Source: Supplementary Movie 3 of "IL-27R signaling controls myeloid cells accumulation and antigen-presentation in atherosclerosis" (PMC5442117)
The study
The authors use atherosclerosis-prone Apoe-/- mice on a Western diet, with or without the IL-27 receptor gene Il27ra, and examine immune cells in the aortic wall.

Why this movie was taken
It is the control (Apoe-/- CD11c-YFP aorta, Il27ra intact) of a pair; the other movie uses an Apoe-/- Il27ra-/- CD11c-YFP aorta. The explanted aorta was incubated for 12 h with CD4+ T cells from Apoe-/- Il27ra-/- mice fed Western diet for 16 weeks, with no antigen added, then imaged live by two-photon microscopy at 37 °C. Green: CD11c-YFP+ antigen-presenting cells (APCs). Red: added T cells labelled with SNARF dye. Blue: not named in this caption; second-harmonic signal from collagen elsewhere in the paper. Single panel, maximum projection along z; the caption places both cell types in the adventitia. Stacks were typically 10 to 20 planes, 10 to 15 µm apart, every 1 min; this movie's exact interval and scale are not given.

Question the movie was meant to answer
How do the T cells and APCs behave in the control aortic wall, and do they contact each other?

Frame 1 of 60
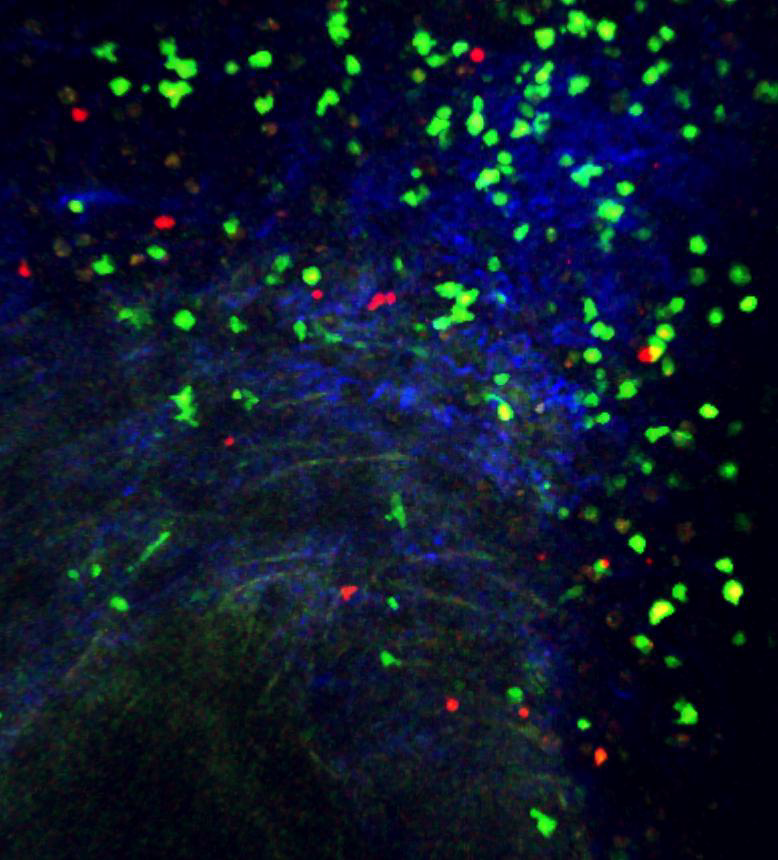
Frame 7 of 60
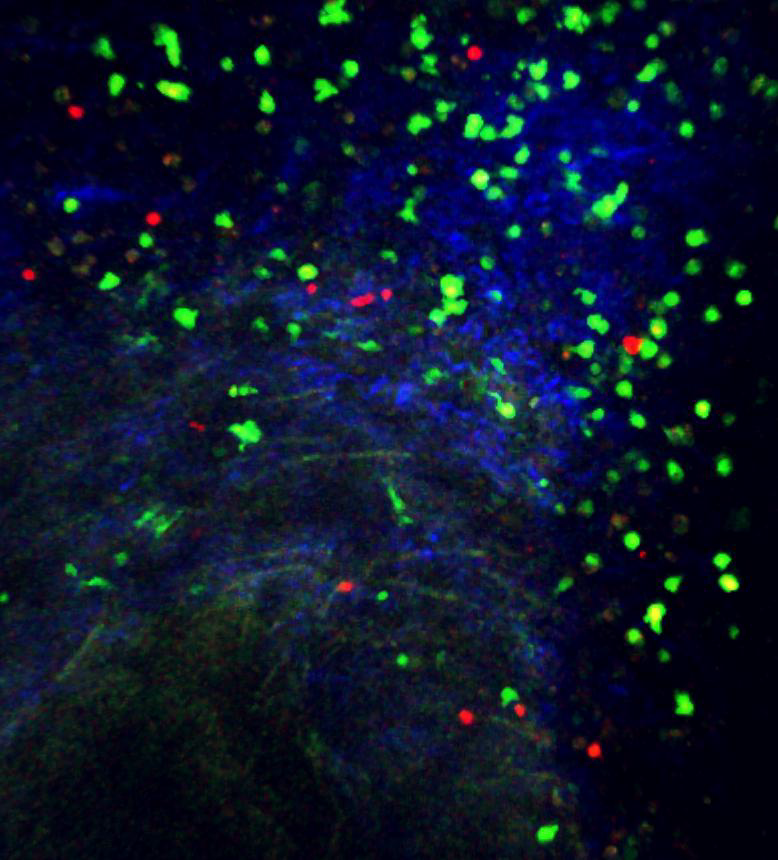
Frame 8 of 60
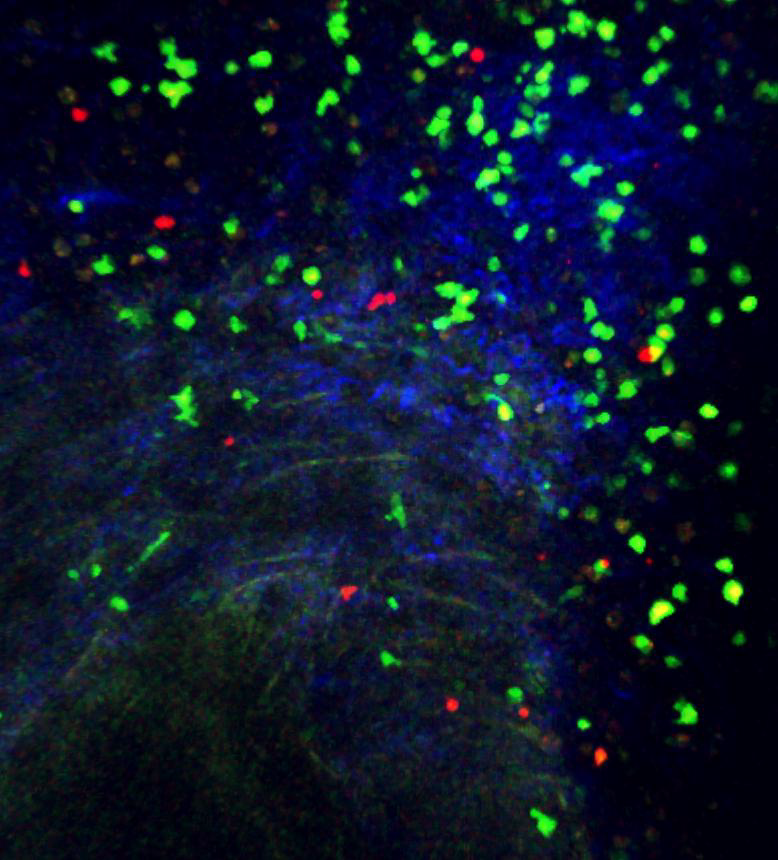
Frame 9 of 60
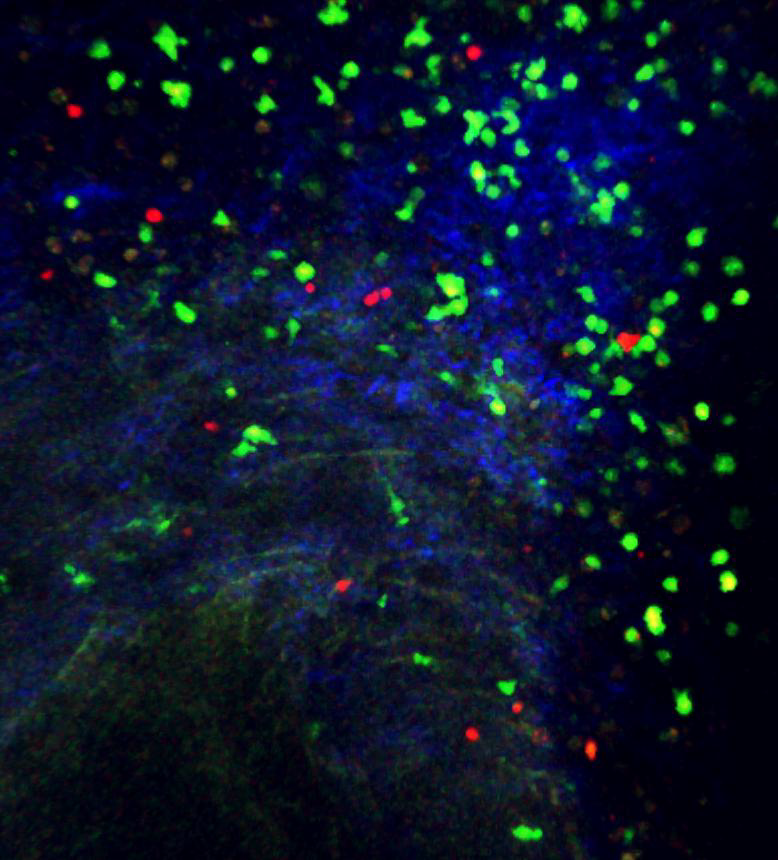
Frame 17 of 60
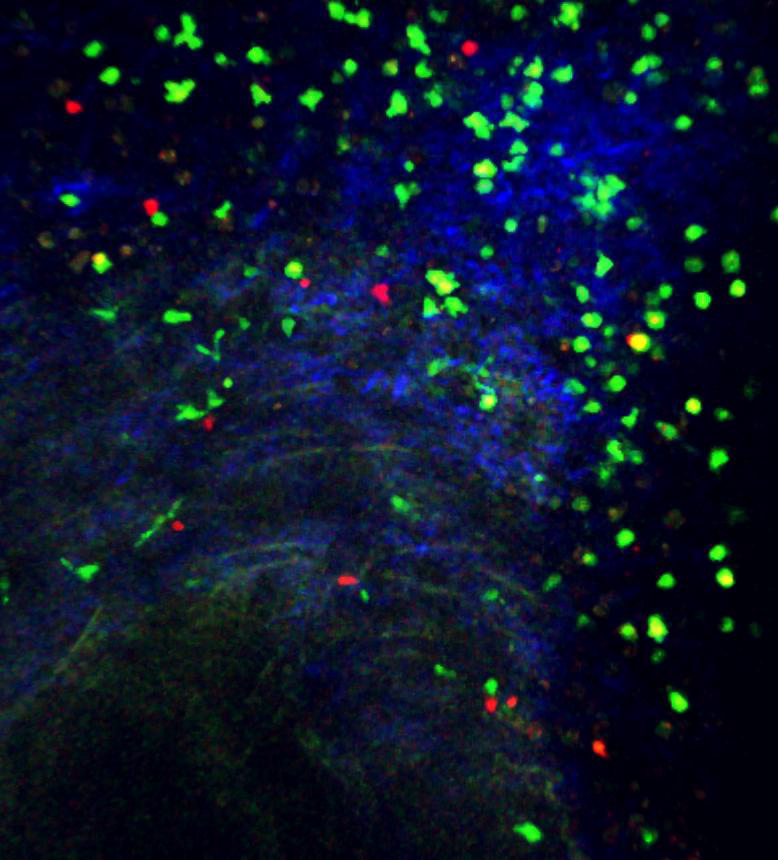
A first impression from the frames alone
One T cell stays in the same APC niche all movie, sliding over and out of its partners in at least two rounds. The T cell never leaves this small group of APCs but is not arrested. SNARF-YFP overlap is partial at frame 1, low around 7-9, high around 16-19, absent around 24-29 and 36-38, high again around 43-48, and lost by 58. It changes flank and shape (wedge, sphere, oval) while staying whole. Elsewhere, motile immune junctions (kinapses) allow a T cell to keep signalling while moving. A tethered, repeatedly renewed contact is an inference. It differs from both arrest and passing scans, and it is the strongest candidate in this control for local antigen or chemokine holding a cell. Two rounds are too few to call it periodic.

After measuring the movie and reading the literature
One T cell lingers beside a moving neighbour
In a movie of a diseased mouse aorta, 1 of 10 tracked T cells stays next to an antigen-presenting cell in 57 of 59 frames while the two cells shift around each other, but the flattened movie cannot show that they touch or that antigen holds them together.

The tests that matter most cannot be run here: depth is lost in the projection, and there is no MHCII blockade or signalling reporter. The test of confinement that could be run came out against the proposed tether.

One of ten tracked red T cells stays within 2 px of an APC in 57 of 59 real frames; the other nine do so in at most 17%. Frame 8 was excluded because it is an exact copy of frame 1, which undermines the reader's frames 7-9. Overlap does rise and fall, high at 14-20 and 40-49, near zero at 25-27 and 33-38. But low overlap mostly means side-by-side: only frame 27 is clear of every APC at all thresholds tried. Contact with the main partner alone holds in 53 of 59 frames, with a brief switch to a second APC at 28. At 15-19 the centres are so close that the cells must be stacked in depth.

Between frames 39 and 49 their relative bearing turns about 270 degrees, but the APC travels as far as the T cell. They shift around each other; the T cell does not simply circle. It then lies against the second APC.

How unusual is this? Sliding the track locally gives equal contact in 5.9% of placements and as many rounds in 9.5%. Persistent nearness plus a large turn together is rarer, 1.6-3.1%, but was chosen after seeing the movie and for one cell picked from ten. T cells almost free of APC neighbours are as confined. T-APC movement is only weakly correlated. The red object is also unusually large, so it may not be a single ordinary T cell.

Movie 4, from the deficient aorta, has one eye-confirmed similar pair among 31 long red tracks, with one round of overlap. Two other high-scoring tracks proved unusable.

What is seen is prolonged projected nearness with changing position. What is untested is touch, antigen, chemokine and signalling. I give sustained moving apposition 0.5 and crowding 0.35.

The source paper's Fig 5D already arrows this cell. Its supplement, read in full, has no other view of this experiment. The nearest opened paper shows moving yet durable T-cell interactions in vitro and warns that in situ imaging cannot resolve the mode. What remains is a single aortic example of a known kind. The unprojected stack and MHCII blockade would decide it.

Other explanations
(1) Coincidence of projection and crowding: a slow T cell and a moving APC in the densest APC patch (local YFP area 0.167, highest of ten). For: all single-measure null p values of about 0.05-0.17 locally; T cells with almost no APC nearby are as confined or more (Rg 12.5 px at YFP 0.002; 7.6 at 0.006; five at 1.5-5), which meets the reader's own refuting condition. Against: joint proximity-plus-turn p 0.016-0.031, before correcting for selection. Probability 0.35.
(2) Antigen- or chemokine-held, repeatedly renewed contact as proposed. For: the lab reports MHCII blockade abolished aortic interactions in earlier work; one brief separation and return at f27-30. Against: nothing here tests it, confinement is ordinary, rounds are common by chance. Probability 0.1, as a sub-case of the best reading.
(3) The red object is a doublet or a SNARF-loaded phagocyte. For: 1.7-4.5 times the mask area of the others. Against: one smooth whole outline. Probability 0.15.
(4) Bleed-through or drift: rejected (green 8-15 in the isolated cell; gaps and bearings are relative to the APC).

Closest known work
PMC5775504 (opened), nearest: T cells keep durable interactions with cell-sized stimulatory spots while moving as kinapses, and its authors say in situ imaging cannot tell confined kinapse from synapse. Same: staying while moving. Differs: in vitro, printed anti-CD3. Left as new: one aortic example of lingering with changing position, mechanism unknown.
PMC5442117 (source; opened): the same cell marked as interacting, no time course found.
PMC6743022 (opened): kinapse-like versus synapse-like motility in infected lymph nodes, set by antigen level.
PMC5647329 (opened): T cells in inflamed lung alternate confined and straight movement, so confinement is common.
The authors' earlier aorta paper (source reference 9) was not found in the open collection and may already contain such behaviour.

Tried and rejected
Drift and bleed-through as causes. Rounds as evidence of renewal (9.5% of local placements give 3 or more). Confinement as evidence of a tether (T cells away from APCs equally confined). T circling a still APC: A moves as far as T (paths 40.8 and 40.0 px), so the earlier wording 'rolls around' was dropped. The turn alone as unusual: p 0.081-0.172. Continuous contact: not at f27, and with A only 53 of 59 frames. Threshold changes: gap-frame count varies 1-9. The Movie 4 cell was lost by the first tracker, then followed; green thresholds in Movie 4 also pick up collagen, so automatic contact scores there are unreliable. The dim third APC's track jumps onto A at f38 and is not used.

